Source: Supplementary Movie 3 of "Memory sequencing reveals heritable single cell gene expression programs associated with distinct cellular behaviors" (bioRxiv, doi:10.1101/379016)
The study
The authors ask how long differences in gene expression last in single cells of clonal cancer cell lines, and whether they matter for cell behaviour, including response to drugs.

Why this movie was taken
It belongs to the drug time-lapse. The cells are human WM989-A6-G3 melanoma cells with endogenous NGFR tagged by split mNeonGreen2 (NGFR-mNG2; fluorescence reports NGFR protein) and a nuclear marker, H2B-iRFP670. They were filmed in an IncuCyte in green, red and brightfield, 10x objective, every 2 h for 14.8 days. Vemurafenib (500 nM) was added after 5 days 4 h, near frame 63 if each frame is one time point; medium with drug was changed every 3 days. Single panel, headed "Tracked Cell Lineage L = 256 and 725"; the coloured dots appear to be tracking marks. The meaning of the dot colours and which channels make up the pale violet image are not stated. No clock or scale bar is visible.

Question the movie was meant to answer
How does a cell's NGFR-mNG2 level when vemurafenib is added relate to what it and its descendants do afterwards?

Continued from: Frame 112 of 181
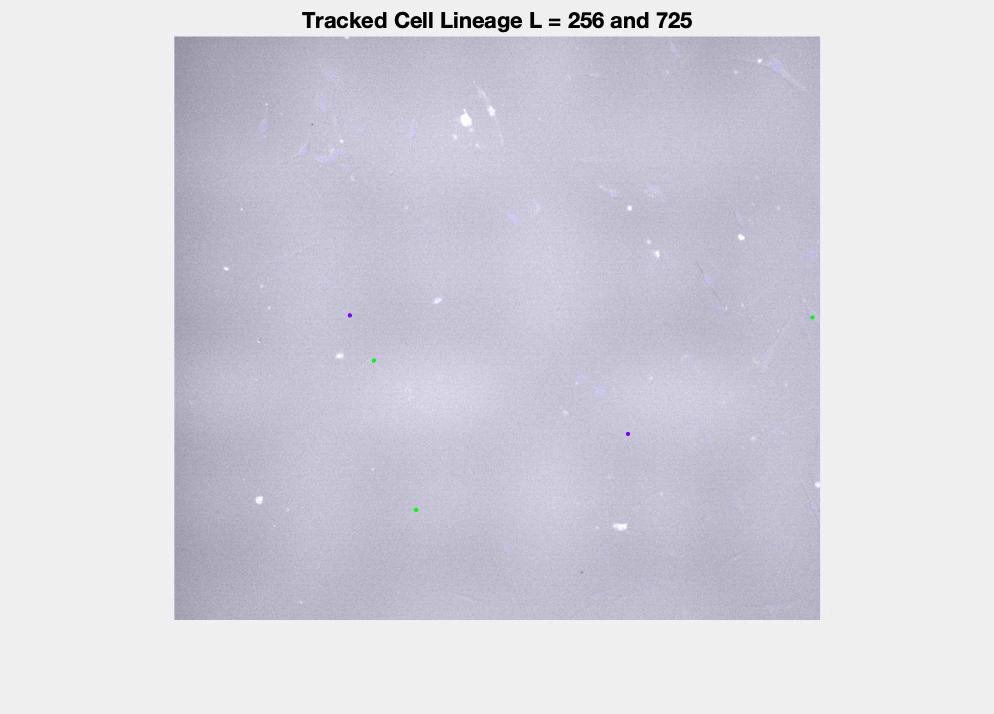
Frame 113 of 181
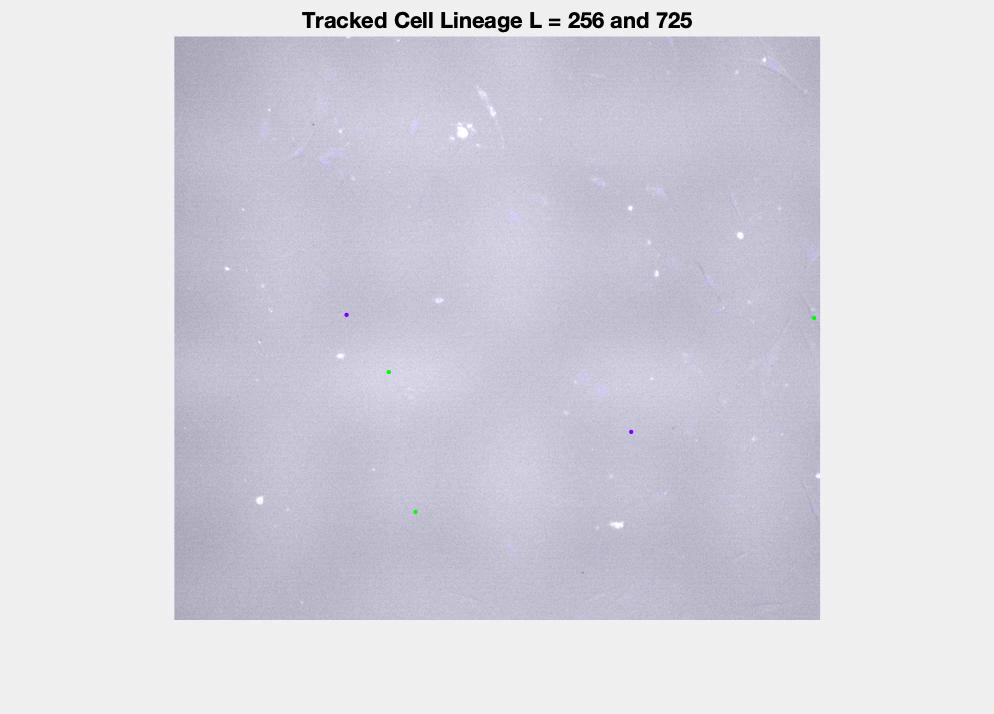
The strongly NGFR-positive cell is still remodelling its surface under vemurafenib. Its smooth teardrop becomes a rounder body fringed by several bright lobes and specks, and it shifts by roughly its own width. Cortical contraction that pushes out blebs, or retraction that leaves receptor-rich membrane behind, could do this in 2 h. Early apoptosis would also bleb, but the body stays large and intensely bright, so death is not established. The smoothing I described at frame 112 was therefore a passing shape, not a steady retraction. The neighbouring process also shows more signal along its length, though redistributed membrane or a focus change could explain this without new NGFR synthesis.

The tracked cell beside the stationary bright body moves clearly farther from it, while the other marks barely shift. Both families keep three and two marks, so migration continues with no division or loss. Another bright body shifts again, probably as loosely attached material.

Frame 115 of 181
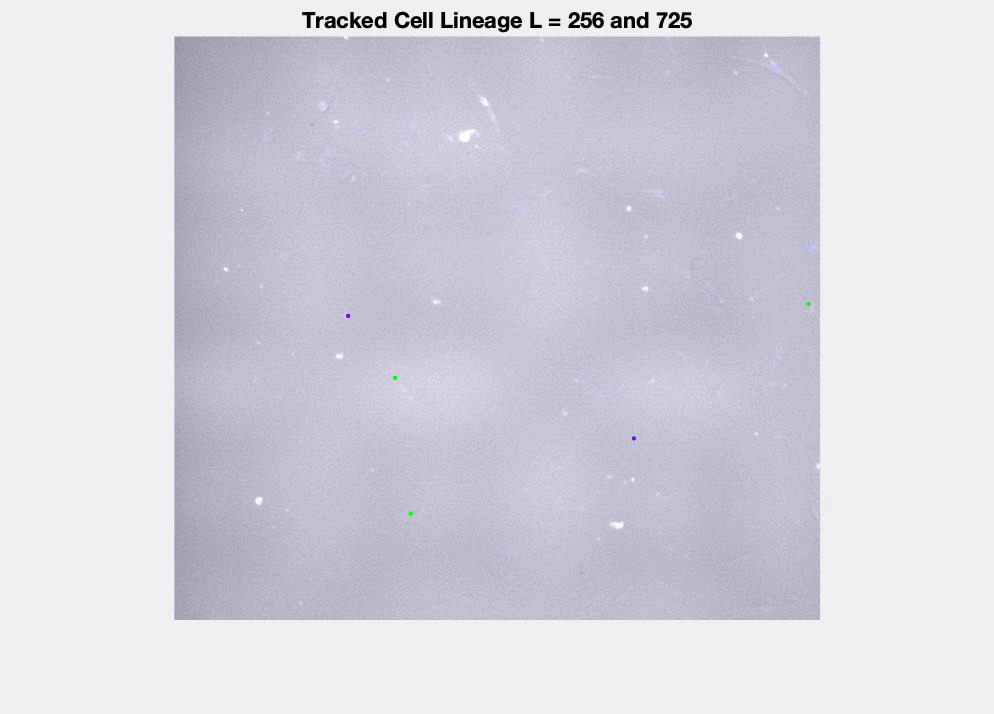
The NGFR-high cell is re-extending under vemurafenib, which makes reversible contraction and respreading likelier than early apoptosis. Its lobed body is still rounded at frame 114, but by frame 115 it has drawn out, with arms on opposite sides and no loss of NGFR-mNG2 brightness. Most of the surrounding lobes are no longer separate, so those I described at frame 113 were probably blebs or short protrusions that have since been reabsorbed, not membrane left behind. Signal on the neighbouring process gathers toward its far end, consistent with membrane redistribution.

A dim cell in the cluster on the NGFR-high cell's side of the dish rounds up by frame 114 and stays round at frame 115. Mitotic entry, weakening adhesion and early death all fit, and no daughters are visible yet.

The tracked cell that had been leaving the stationary bright body moves farther off, then turns partly back, so its motion is wandering (or includes tracking jitter). Both families keep three and two marks, with no division or loss.

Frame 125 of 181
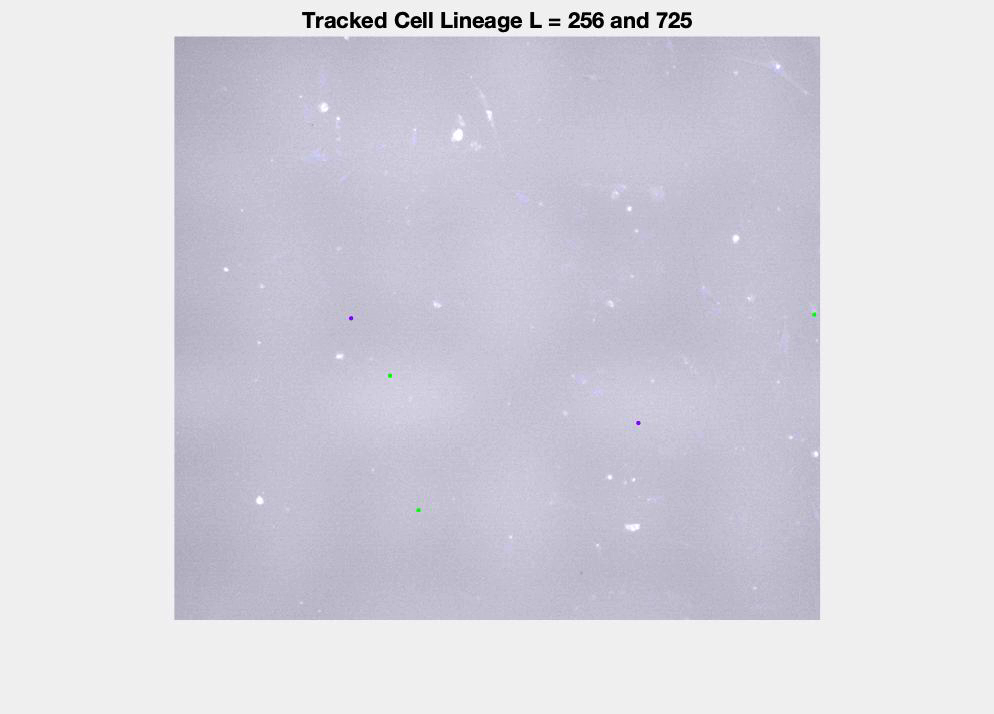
Under vemurafenib, rounding and division are coming apart. The dim cell that rounded up by frame 114 stays round for about 20 h more and brightens markedly, especially from frame 120, without producing visible daughters. That is too long for ordinary mitosis, so mitotic arrest or slow death with weakening adhesion is likelier. Its brightness could reflect new NGFR, but a rounded body also concentrates surface signal, and dying cells can autofluoresce.

The NGFR-high cell contracts again by frame 117 and remains mostly compact while its lobes and short processes rearrange, so the re-extension at frame 115 was brief and weaker evidence for recovery than I suggested. Its sustained brightness shows that the signal persists, not that the cell is healthy.

One tracked cell crawls back almost to the stationary bright body by frames 118–120, then reverses and leaves, supporting wandering over attraction. Both families keep three and two marks with no obvious NGFR gain. Twenty more hours without division strengthen the case for arrest in these motile survivors.

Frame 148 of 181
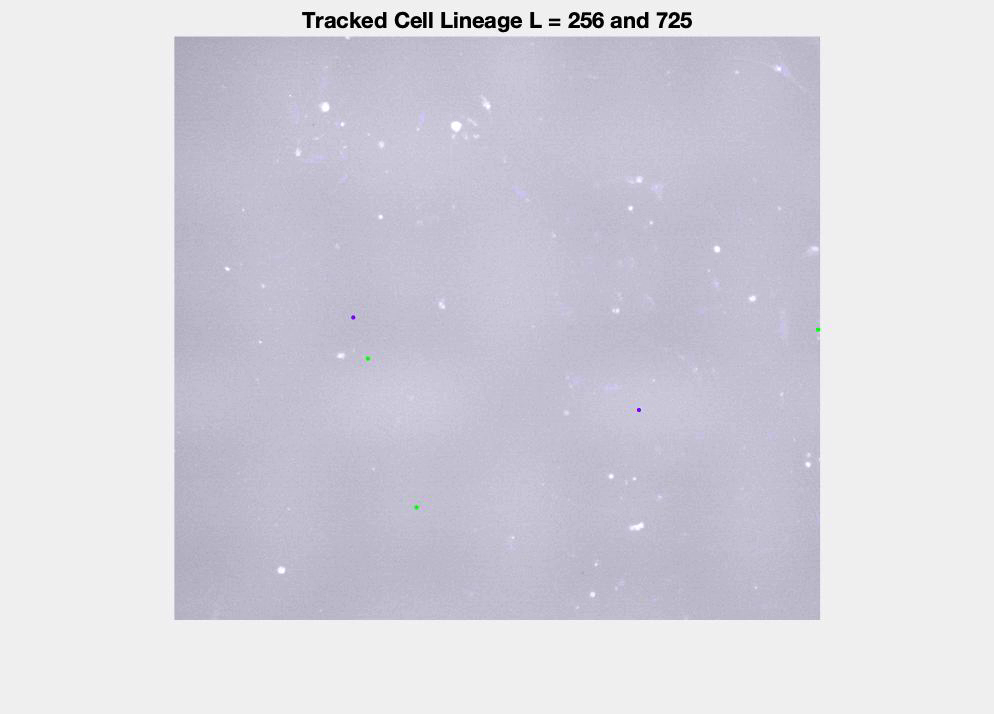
Under sustained vemurafenib, the tracked families neither grow nor shrink over about 46 h. Three and two marks remain, and their cells stay adherent with little net movement except the wanderer, which again approaches the stationary bright body. This strengthens the case for a lasting cytostatic state, probably G1 arrest, without obvious NGFR gain. Marks of three of the five cells drop out for single frames and return in place, including the wanderer's at frames 137 and 143, so earlier missing marks cannot be read as deaths.

Elsewhere, bright cells stay contracted. The NGFR-high body is a smooth, strongly positive ball with separate specks nearby, less than half the projected area that its probable mother had when rounded for division at frame 38, so shrinkage or a remnant is plausible and recovery less so. The process beside it shortens to a compact bright piece by frame 148. The cell rounded since frame 114 remains so after nearly 70 h, its signal flat from about frame 130, effectively excluding normal mitosis. A few untracked dim cells become compact and bright, through NGFR gain, concentrated membrane or dying-cell autofluorescence.

No comparable washout appears near frame 142, where a 72 h exchange was expected, so the exchange interval was evidently not constant.

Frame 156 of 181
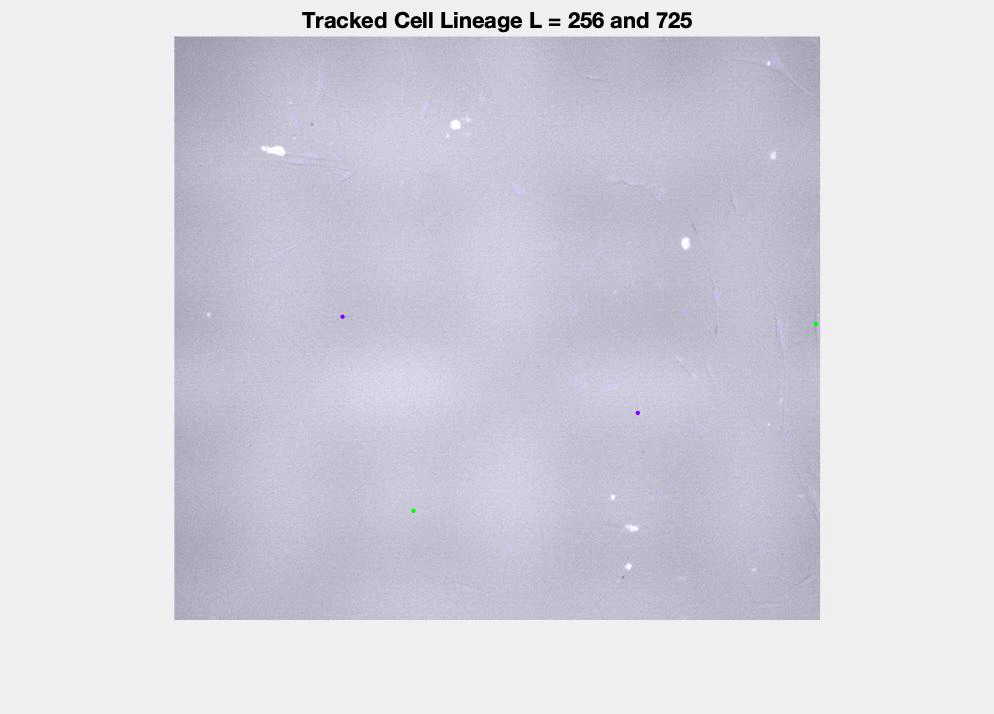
A second culture-wide washout now separates firmly attached survivors from loose material. Cells change little through frame 155, then within one sampling interval most compact bright bodies disappear, including the cell rounded since frame 114 and the bright body beside the wanderer. Fluid exchange probably removed dying or weakly attached cells; two large bright clumps in new places may be displaced material, since NGFR synthesis would not normally be so fast. The NGFR-high ball remains in place, so it is firmly anchored, though still not demonstrably healthy. Thin, spindle-shaped survivors also become clearer, but altered contrast or focus may simply reveal them.

The wanderer's mark disappears at frame 154, taking its family from three to two, but a small pale body stays at its last position through frame 155 and is gone after the washout. Tracking loss followed by detachment in the exchange is therefore likelier than death before it. The other family keeps two, and all four remaining marks stay through the disturbance, without division. This exchange comes about 100 h after the last. A companion movie from the same study shows three abrupt disturbances with the same 70 h and 100 h spacing, so the schedule was probably stretched, and frame 71 remains the best candidate for drug arrival.

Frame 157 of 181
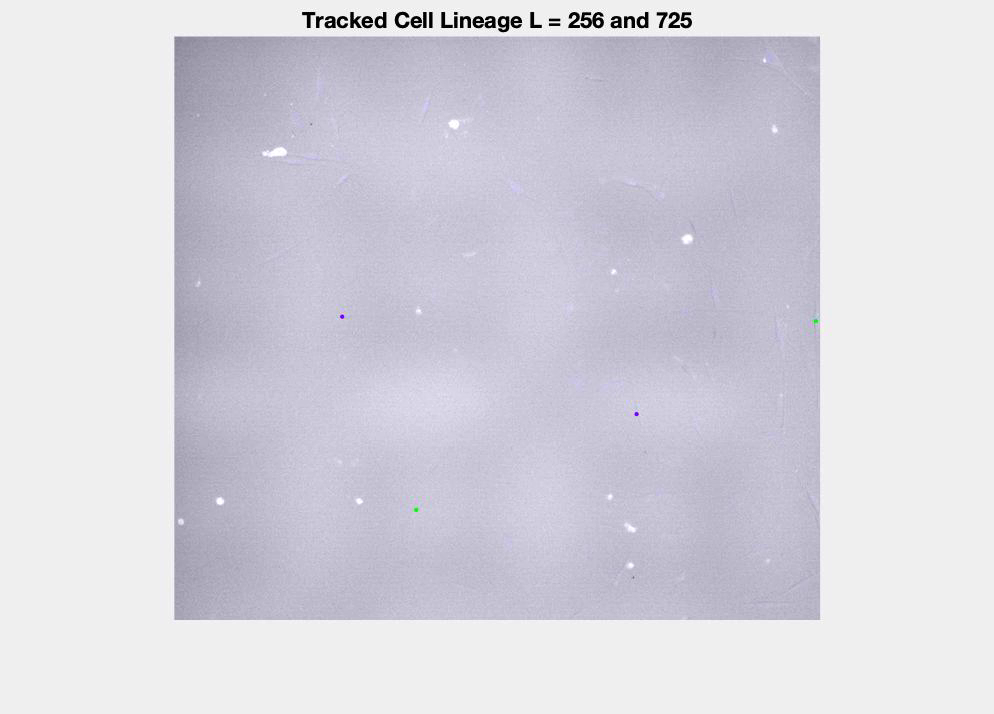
Loose material is settling back after the fluid exchange while the drug-treated survivors stay anchored, the same sequence seen after the earlier washout. Within 2 h, compact bright bodies appear in dish areas that were empty at frame 156, several of them far from any visible cell. That is too fast for cells there to build up so much NGFR-mNG2, so these are probably dying cells or fragments coming down from the medium. Some of the loss I put down to removal at frame 156 was therefore probably temporary suspension or displacement.

The NGFR-high ball keeps its place and strong signal. The two large clumps that arrived with the exchange also stay put, one smoothing its ragged outline, so they have settled or attached, though neither shows spreading that would demonstrate viability.

The dim spindle-shaped cells persist in nearly the same positions, supporting firm adhesion. Both tracked families keep two marks, barely moving, with no division and no obvious NGFR gain.

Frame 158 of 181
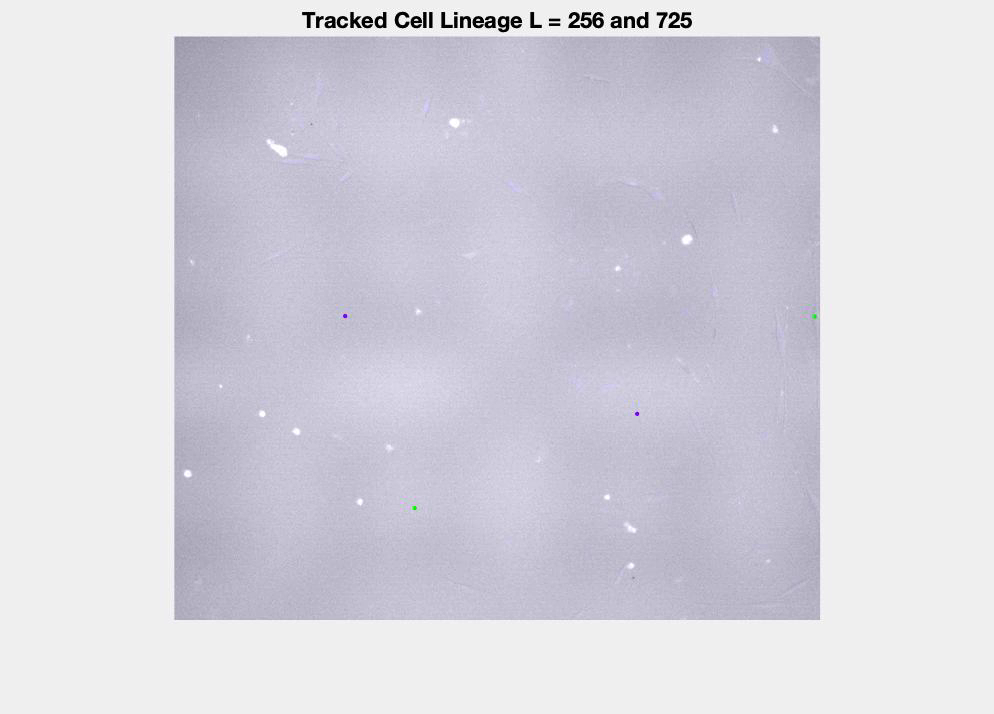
Loose material is still moving about 4 h after the fluid exchange, while the drug-treated survivors hold their positions. On one side of the dish, two compact bright bodies leave their places and similar ones appear several cell widths away in 2 h, along with fainter specks. Drifting dying cells or fragments explain this better than rapid NGFR synthesis, so the settling I described at frame 157 is incomplete.

One large bright clump, lying against dim spindle-shaped cells, swings its narrow end round while its broad end barely moves. It is probably tethered at the broad end, perhaps to those cells or the dish. Passive pivoting in the medium and active reshaping both fit, so the turn does not show viability. The other large clump and the NGFR-high ball stay in place, still strongly positive.

Both tracked families keep two marks with only slight shifts, no division and no obvious NGFR gain, consistent with continued arrest.

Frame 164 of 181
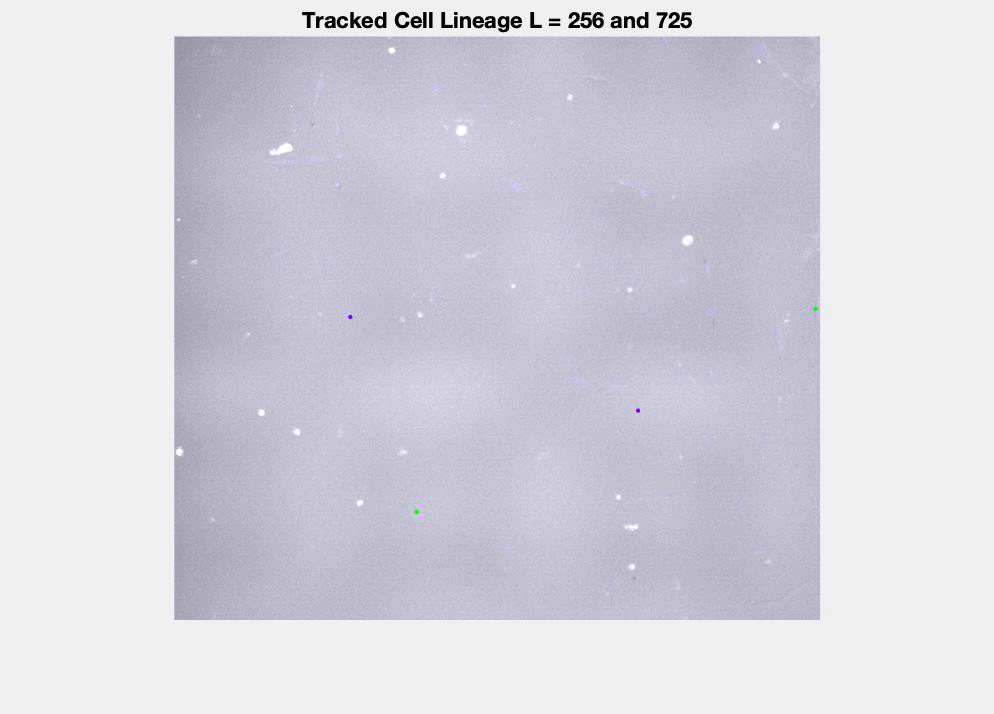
The drug-treated survivors remain anchored and undivided while loose material finally settles. Most relocations of compact bright bodies, including new arrivals near the NGFR-high ball, finish by about frame 160, roughly 8 h after the fluid exchange; most then hold position. That sequence fits sedimentation and loose attachment better than new NGFR synthesis, and lying still does not show the bodies are alive.

The NGFR-high ball shifts by less than its own width and stays intensely positive with small specks around it. It shows no spreading, so persistent NGFR signal is not accompanied by recovery of an adherent shape. The clump against the spindle-shaped cells keeps pivoting until about frame 161, then holds a two-lobed form, consistent with tethering and passive settling, though slow contraction is possible.

One tracked mark vanishes at frames 160 and 163 but returns each time near the same place, direct evidence of tracking dropout instead of death. Both families therefore still have two members, with no division or obvious NGFR gain over 12 h.

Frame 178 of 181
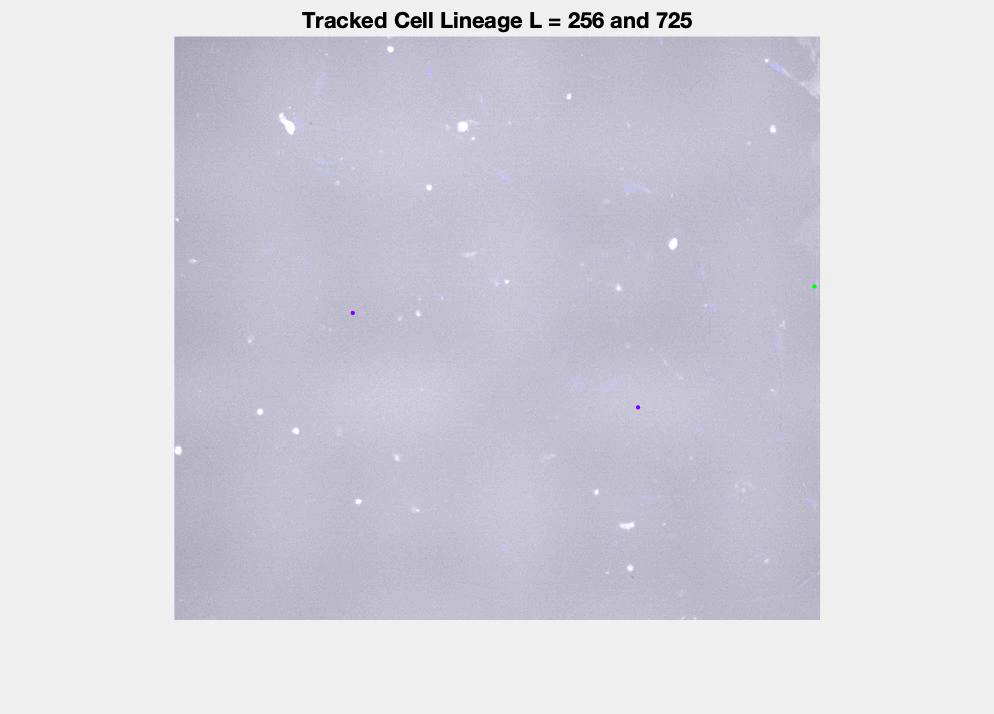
Late in treatment, an NGFR-positive flat cell or group spreads into view at the dish's upper corner. Pale signal is detectable at the margin by frame 168 and becomes a broad, ruffled sheet by frame 178, with fainter patches farther along the edge. The thin process meeting it belongs mainly to a different cell, a dim one with a visible nucleus that has lain near the corner since the washout. Growth over about 20 h inward from the field boundary fits living, adherent cells moving in better than settling debris, but new NGFR synthesis cannot be excluded, and neither cell is tracked there.

The NGFR-high ball stays anchored and unspread, with a new speck beside it from frame 169. The clump near the spindle-shaped cells turns steadily from frame 169, so its stillness after frame 161 was only a pause; active contraction is now more plausible than passive settling, though neither proves viability.

One tracked mark disappears at frame 177. A small bright body had already drifted up beside that mark over the preceding frames and stays there, so it need not be the tracked cell contracting or dying, and this movie has shown similar dropout. The other three marks persist, with no division.

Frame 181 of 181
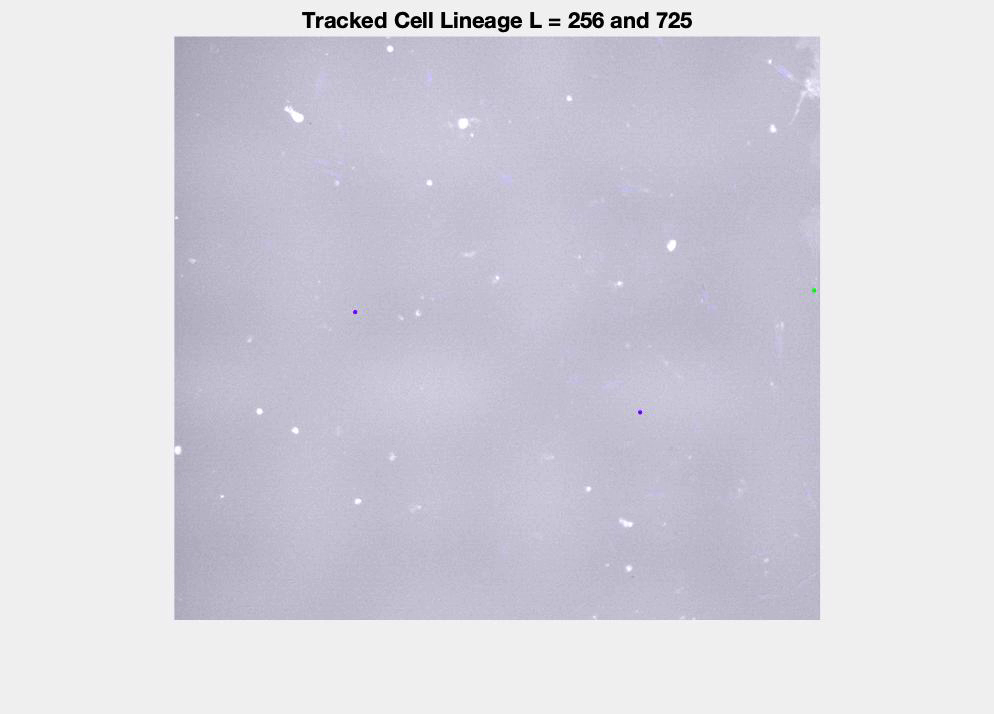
The flat cell at the dish's upper corner is alive enough to remodel quickly under prolonged vemurafenib. Over the last 4 h its pale sheet gives way to a bright, branched body lying farther inside the field, and a long process appears beyond the sheet's former edge by frame 181. Entry from outside the field with active protrusion fits best; contraction concentrating surface NGFR-mNG2 could explain the brightening, so new synthesis is unproven. Its branched shape resembles the original NGFR-high cell before drug, but its ancestry is unknown.

The clump near the spindle-shaped cells swings one way, then back, so the steady turning I described at frame 178 is weaker evidence for active contraction. The NGFR-high ball stays anchored and rounded.

The three remaining tracked marks persist, and the missing one does not return. At its place the small bright body stays put and a pale patch spreads beside it from frame 178, so a spreading cell with weak NGFR signal may be present there; whether it is the tracked cell is unknown. Neither family has added a convincing division since about frame 87, nearly eight days, suggesting durable cytostasis in NGFR-low cells. The NGFR-high cells were never marked, so this movie alone cannot compare their descendants' fate.

